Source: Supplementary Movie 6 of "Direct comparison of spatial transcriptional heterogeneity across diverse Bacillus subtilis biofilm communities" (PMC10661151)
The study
The authors compare gene expression between populations of B. subtilis strain NDmed grown as swarming colonies, floating pellicles and submerged biofilms, using RNA-seq and live confocal imaging of fluorescent transcriptional reporters.

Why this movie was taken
It follows two reporters in one strain during submerged biofilm development. Strain GM3924 (NDmed background) carries Phag-gfpmut3 (green, transcription of hag, the flagellin gene, reporting motility) and PtapA-mCherry (red, transcription of the tapA-tasA operon, encoding matrix components). Colour shows reporter signal, so cells expressing neither may be invisible. Cells grow without shaking in defined B-medium with glucose, in a microscopy-grade 96-well plate at 30 °C. Single panel: a 3D Imaris projection of confocal z-stacks (1 µm steps) in a perspective box with a grid; which face is the well bottom is not labelled. One stack per hour for 48 h; the printed clock runs from 0:00:00 to about 47:00:11 (h:min:s). Scale bar 30 µm.

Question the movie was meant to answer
When and where in the imaged volume are the motility and matrix reporters expressed over two days, and how do the two relate to each other?

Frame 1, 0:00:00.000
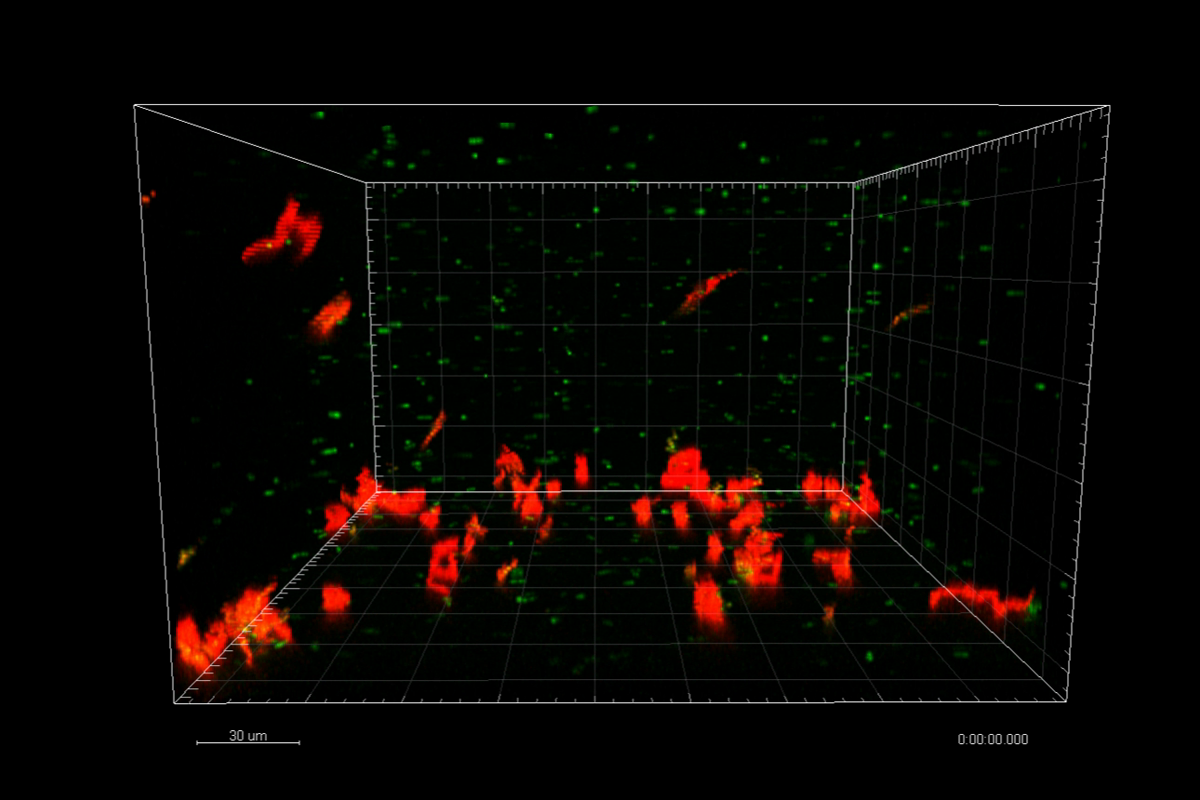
In this submerged community, genetically identical *B. subtilis* cells divide labour between swimming and building matrix. In other work on the species, the sigma factor SigD drives hag, so motile cells make flagellin and swim singly. Where SinI or SlrR ties up the repressor SinR, the tapA operon is released to supply TasA fibres and their partner TapA, while SinR-SlrR helps shut off hag and cell separation, giving bound chains. The movie asks when and where each programme runs over two days. Both reporters show transcription through fairly stable proteins, so signal can outlast promoter activity.

At clock zero, the population is already split. Hag-expressing cells are small, separate points dispersed through the whole depth, as expected for planktonic swimmers, although hourly stacks cannot show swimming. The tapA reporter is strong in compact clumps, most lying near one face, which is probably the well bottom, with a few clumps and strands suspended above. These are probably matrix-bound chains that have settled or attached, perhaps carried over from the inoculum, since such bright clusters need prior expression. Some clumps contain spots with both signals, which could be cells switching with leftover reporter, or different cells packed too closely to resolve. Much of the volume lacks signal, but non-expressing cells would be invisible.

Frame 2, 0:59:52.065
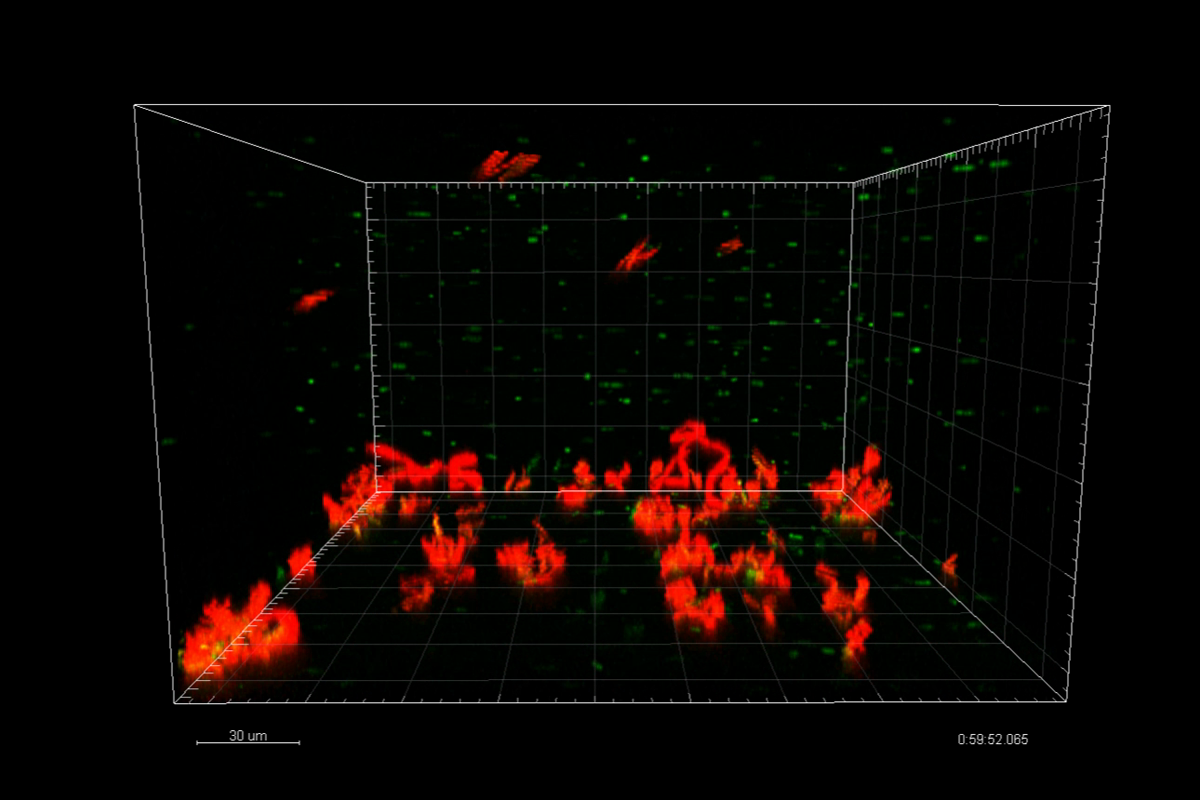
The tapA-expressing population is consolidating near the presumed well bottom, probably by chain growth plus settling of chains from above. Long, looping cables now arch up from the base where a compact clump and shorter pieces lay an hour ago. Daughter cells that stay joined would lengthen a chain end to end, and a chain held at its ends or entangled must buckle into such loops. If these cables did grow in place, their strong mCherry signal argues for continued tapA transcription, since division would otherwise dilute it.

Many basal clumps do not match their earlier positions, and the suspended strands have been replaced or displaced, so many aggregates are probably only loosely attached; hourly stacks cannot separate growth from arrival.

Hag-expressing cells remain single and scattered through the liquid, but have already thinned by about a quarter, perhaps as some attach, leave the volume or dim. The looped cables show almost no hag signal, consistent with mutually exclusive programmes, while a few basal clumps still contain mixed spots.

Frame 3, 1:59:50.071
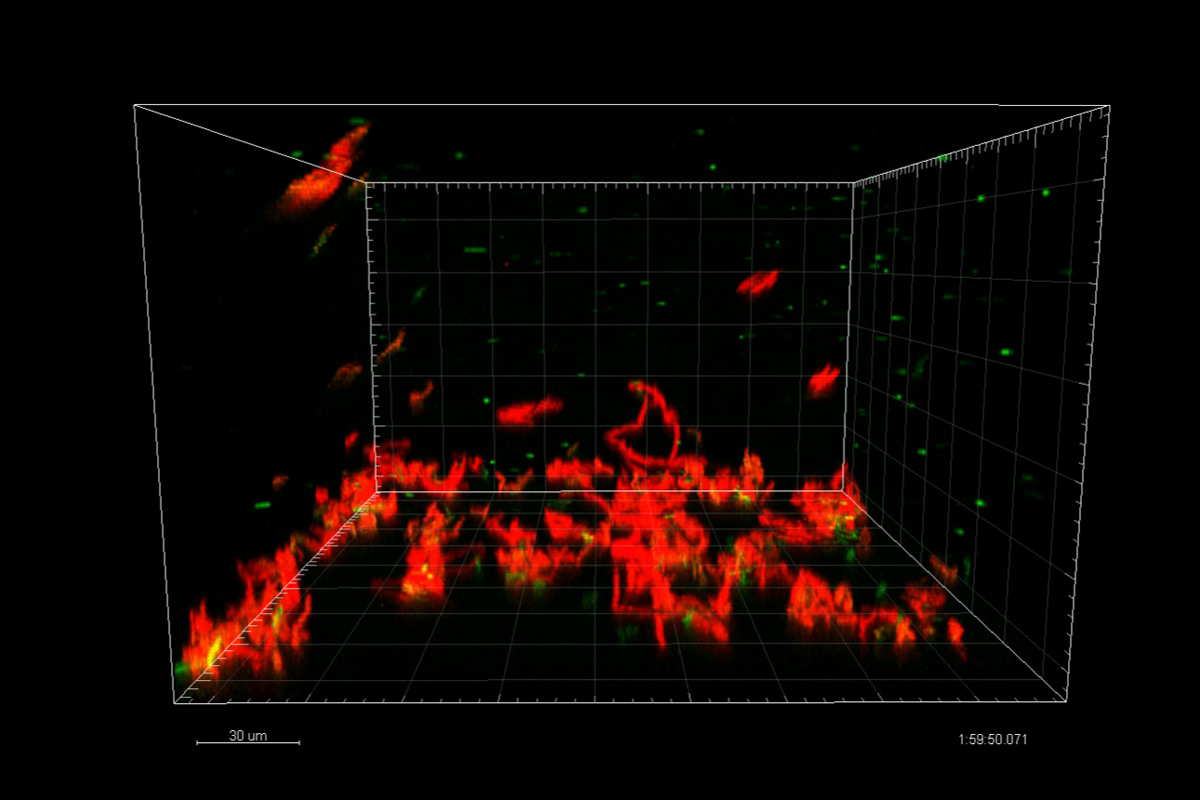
Matrix-expressing chains are now joining into a basal network. Most large tapA-positive clumps have counterparts near their earlier sites, but have spread sideways and merged, especially around the central aggregate. That persistence suggests firmer anchorage than over the first hour and favours growth of joined chains in place, with settling from above probably adding more. Bright mCherry across the larger biomass implies that tapA transcription continues. The central cable now forms a taller, more open loop, as expected if a tethered chain lengthens and buckles, although it could be a rearranged or different chain.

Hag-expressing single cells have become clearly sparser in the liquid. They may have switched hag off and diluted their GFP, joined aggregates or swum out of the volume. Several suspended strands carry weak signal from both reporters, which could mark motile cells becoming matrix-producing chains with leftover GFP. Small hag-positive pockets remain in and beside basal clumps, so the division of labour persists there too.

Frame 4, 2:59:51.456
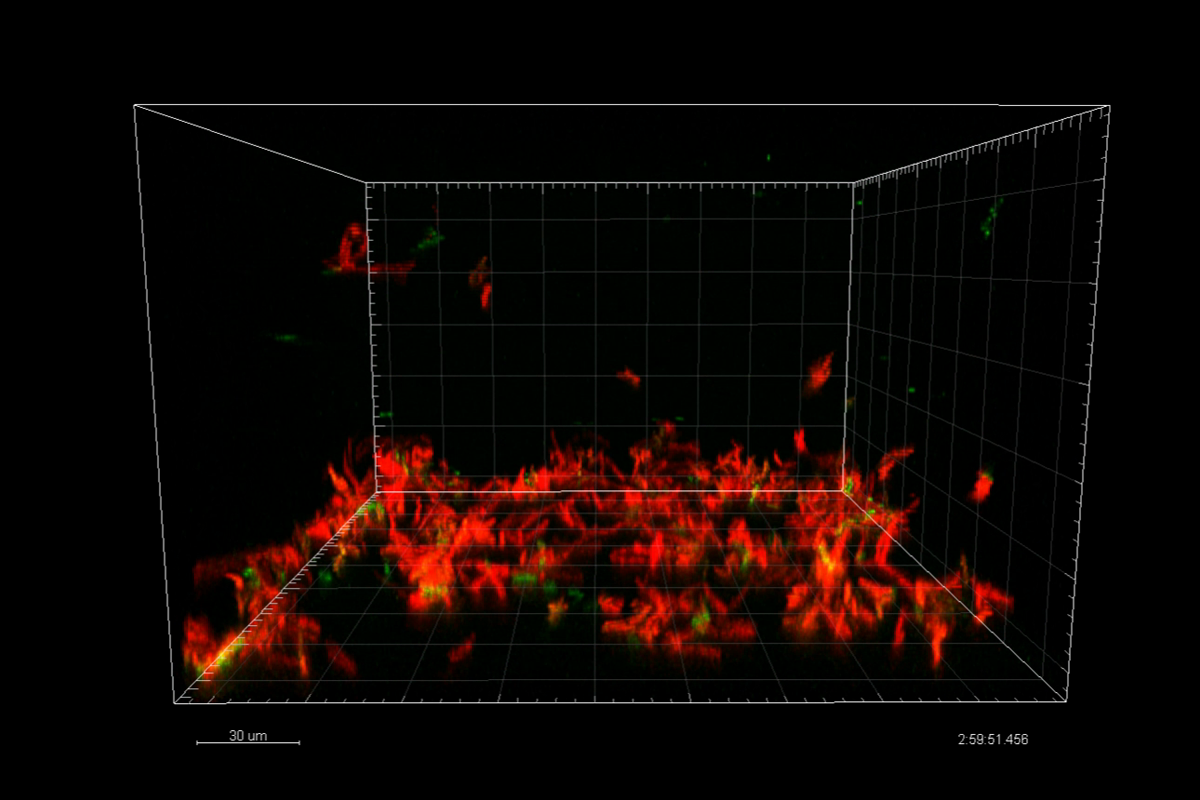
The matrix-producing population is changing from separate clumps into a broader, more even mat. tapA-expressing chains now bridge most gaps across the base, and many short strands project upward, but the intensely bright area has shrunk by about a quarter, so the mat spreads without any overall gain in mCherry signal. The left clump persists, but the compact central aggregate has opened into looser strands and its tall loop is gone, so it may have collapsed, broken or moved. My earlier inference of firm anchorage therefore holds only for some clumps. Chain growth, rearrangement and settling probably all contribute, the last fitting the fewer suspended tapA-positive strands.

Hag-expressing single cells have almost vanished from the liquid, at roughly a tenth or less of their starting number, while hag-positive pockets persist at the base and within the mat. Losing so many within an hour is fast for dilution of stable GFP. In the study's companion movie of NDmed cells carrying GFP not driven by hag, free cells also become scarce over the first four hours, so most swimmers here probably attached or left, with hag shut-off secondary. The few remaining suspended hag signals include small groups of points, either loose clusters or one cell caught repeatedly while moving during the stack.

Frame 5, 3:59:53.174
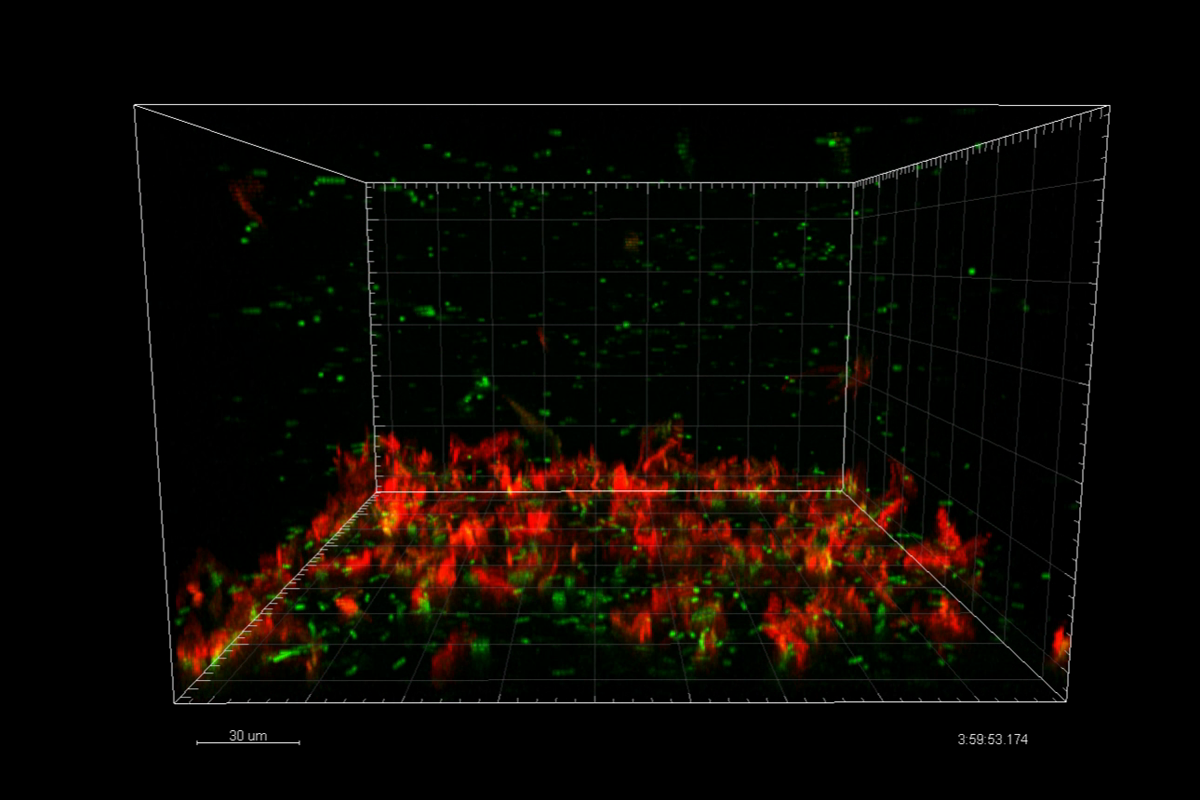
Motile cells have returned, so the earlier loss of hag signal was not a lasting switch of the whole community to matrix production. Where almost none remained an hour ago, hag-expressing single cells are again scattered through the liquid at about their starting density, and many also occupy gaps in and beneath the basal mat. Division alone could hardly produce a rise of about tenfold in one hour. Cells probably entered from outside the volume or left the base; some too dim to see may have switched hag on. Most suspended cells show little mCherry, which argues against recent origin from strongly tapA-expressing chains.

The matrix-producing mat persists but its tapA reporter has dropped sharply, by about a third overall and by more than half in its brightest parts: bright tapA clumps now stand among dimmer strands, and the few suspended strands are faint. Weaker tapA transcription with dilution by growth could explain this, as could chain breakage or rearrangement. The two programmes now run side by side at the base, mostly in separate cells, with some mixed spots still unresolved.

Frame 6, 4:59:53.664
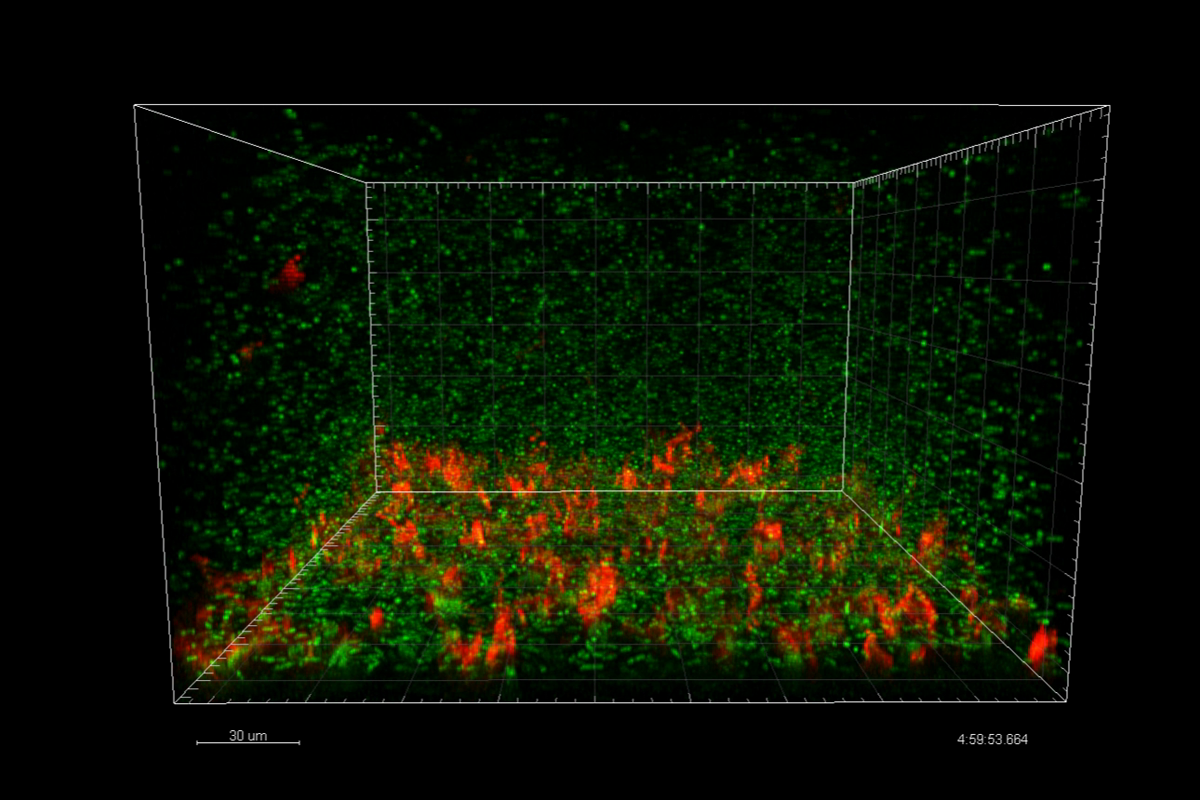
Motile cells now dominate the liquid, so the return of hag expression at four hours was the start of a sustained expansion. Hag-expressing single cells have multiplied at least fivefold and pack the liquid, most densely just above and within the basal layer. One hour of division is unlikely to yield this many. In the companion movie of NDmed cells carrying GFP not driven by hag, free cells are also scarce at four hours and surge about sixfold at five. The surge is therefore probably mainly a rise in cell number, with cells released from the base or swimming in, more than dark floating cells switching on SigD-driven hag.

The matrix-producing mat changes less than in the previous hour: the total tapA signal at the base holds, but distinct strands give way to clumps set in a dim, diffuse signal. Some cells may be separating from chains; in other work, SigD drives cell-separating autolysins as well as flagellin (PMC8003051). Yet the companion strain keeps a continuous mat of chains at this age, so strands here may be losing reporter rather than disappearing. Mottled hag and weak mCherry between clumps could be converting cells, or separate cells overlapping in projection. Since few cells in the liquid carry mCherry, mass release of strongly tapA-expressing cells remains unsupported.

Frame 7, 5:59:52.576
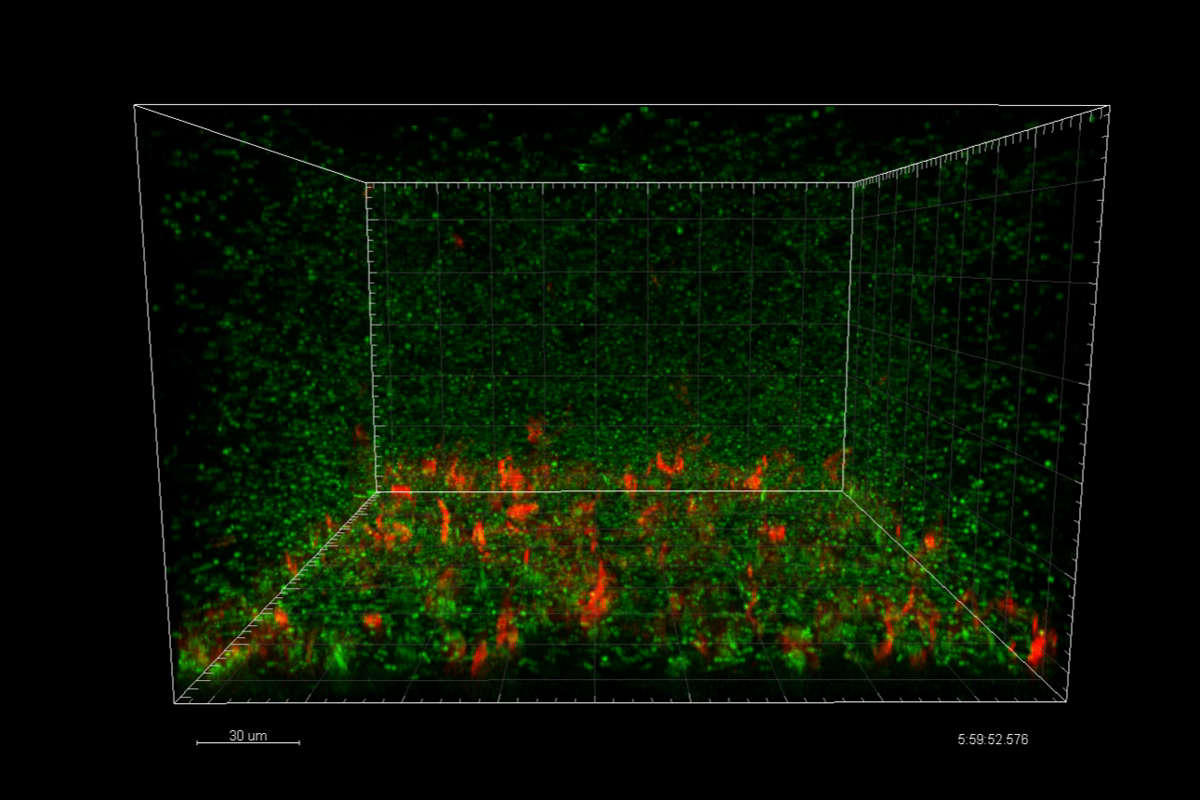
The matrix-producing minority shrinks fast this hour while the surge of motile cells has stopped. tapA signal at the base falls by about a third, and its bright area by more than half, the steepest proportional loss since the mat formed. Most large tapA-positive clumps persist near their earlier sites with less bright biomass. The central aggregate shows how they erode: its strongly tapA-expressing part has narrowed to a slender strand, flanked by weak mCherry mixed with hag-positive points where bright cells lay an hour ago. Peripheral cells have probably reduced tapA transcription and are diluting mCherry as they grow, while some switch on hag or swimmers move into the loosening edge; the projection cannot separate these. Chain breakage or detachment could also remove bright cells.

Hag-expressing cells still fill the liquid but show no clear further gain in number after last hour's surge, and markedly fewer are bright. Continued division with lower hag transcription would dilute GFP in this way, offset by cells leaving or attaching, and bleaching could add to it. The two clumps suspended at the left are gone, and only a few faint tapA-positive pieces float elsewhere, so the cells in the liquid remain almost entirely the hag-expressing kind.

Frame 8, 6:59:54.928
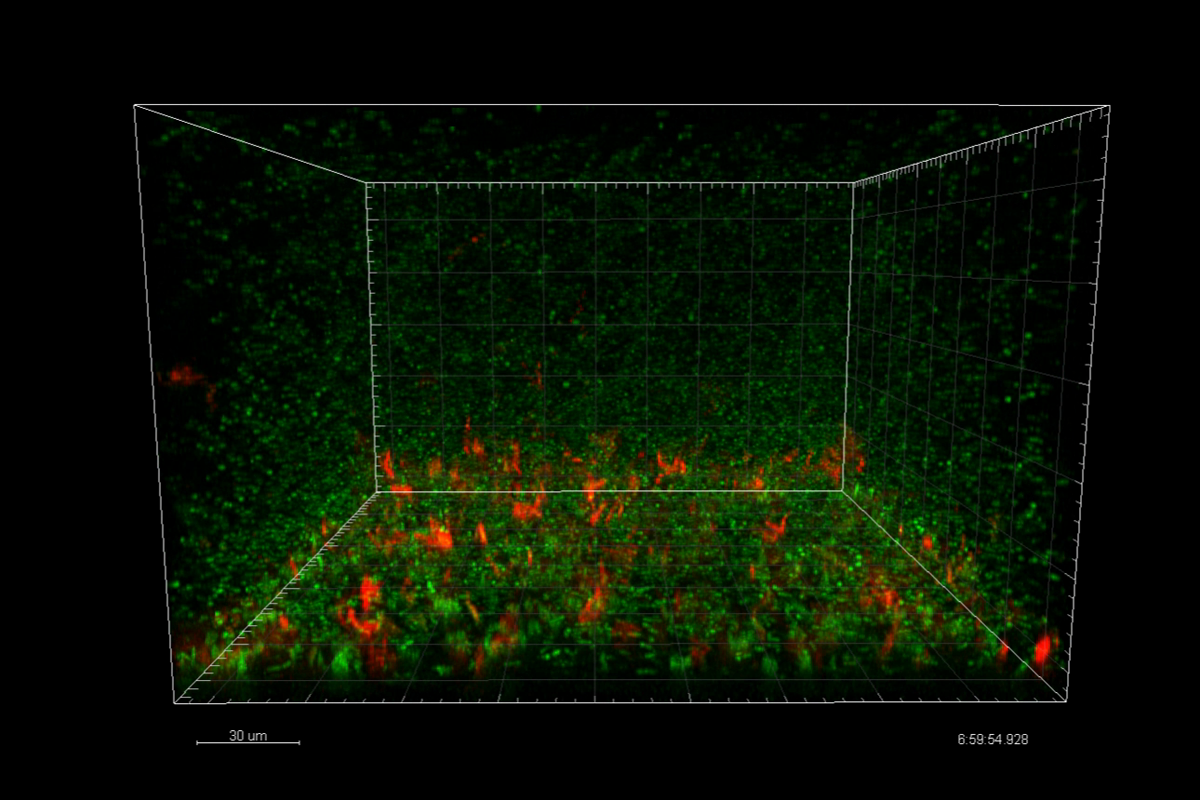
The matrix-producing minority is now turning over locally rather than shrinking everywhere. The central aggregate has dimmed further, and other nearby front clumps have faded into weak mCherry among hag-positive cells, as expected if tapA transcription has fallen and growth dilutes the reporter. Yet at the front left, a large hooked tapA-positive cluster stands where there was only a small compact clump, and another clump behind it has become brighter and denser. One hour of chain growth probably cannot account for all of the front cluster, so a settling or shifting chain may have joined it. A new clump suspended at the left and several faint strands in the liquid show that matrix-expressing pieces still move through the volume, either detached from the base or drifting in.

Hag-expressing cells still fill the liquid but look dimmer there, while those at the base stay bright. Suspended cells may be lowering hag transcription and diluting GFP, although scattering by the denser base could also dim them.

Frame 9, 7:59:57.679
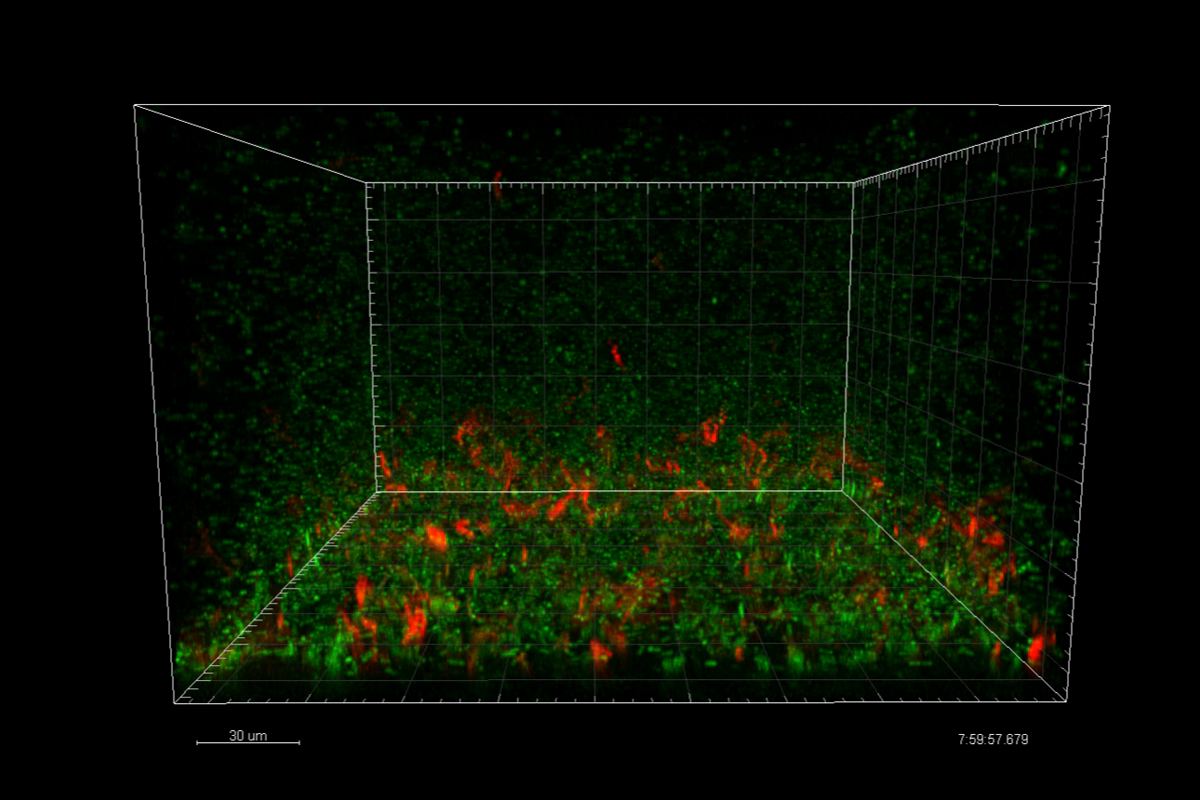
The matrix-producing minority is regrouping into longer chains, and its steep shrinkage has at least paused: total tapA signal at the base is only slightly lower than an hour ago. Longer tapA-positive strands now arch from the back of the basal layer into the liquid, where shorter upright pieces stood an hour ago, and a larger cluster has appeared along the right side. Chain elongation with continued tapA transcription would explain the arches, but without a net gain in signal, strands settling or becoming entangled there is at least as likely. Turnover continues: the hooked front-left cluster has shrunk beside a new bright clump, while the compact clump behind it persists. The clump suspended at the left is gone, and short bright pieces now float at mid-depth and near the top, so matrix-expressing fragments still move through the liquid.

Hag-expressing single cells remain throughout the liquid, though dimmer, and stay dense at the base. A few thin basal strands carry weak signal from both reporters, perhaps cells switching from motility to chaining with leftover GFP, although overlap in projection could look the same.

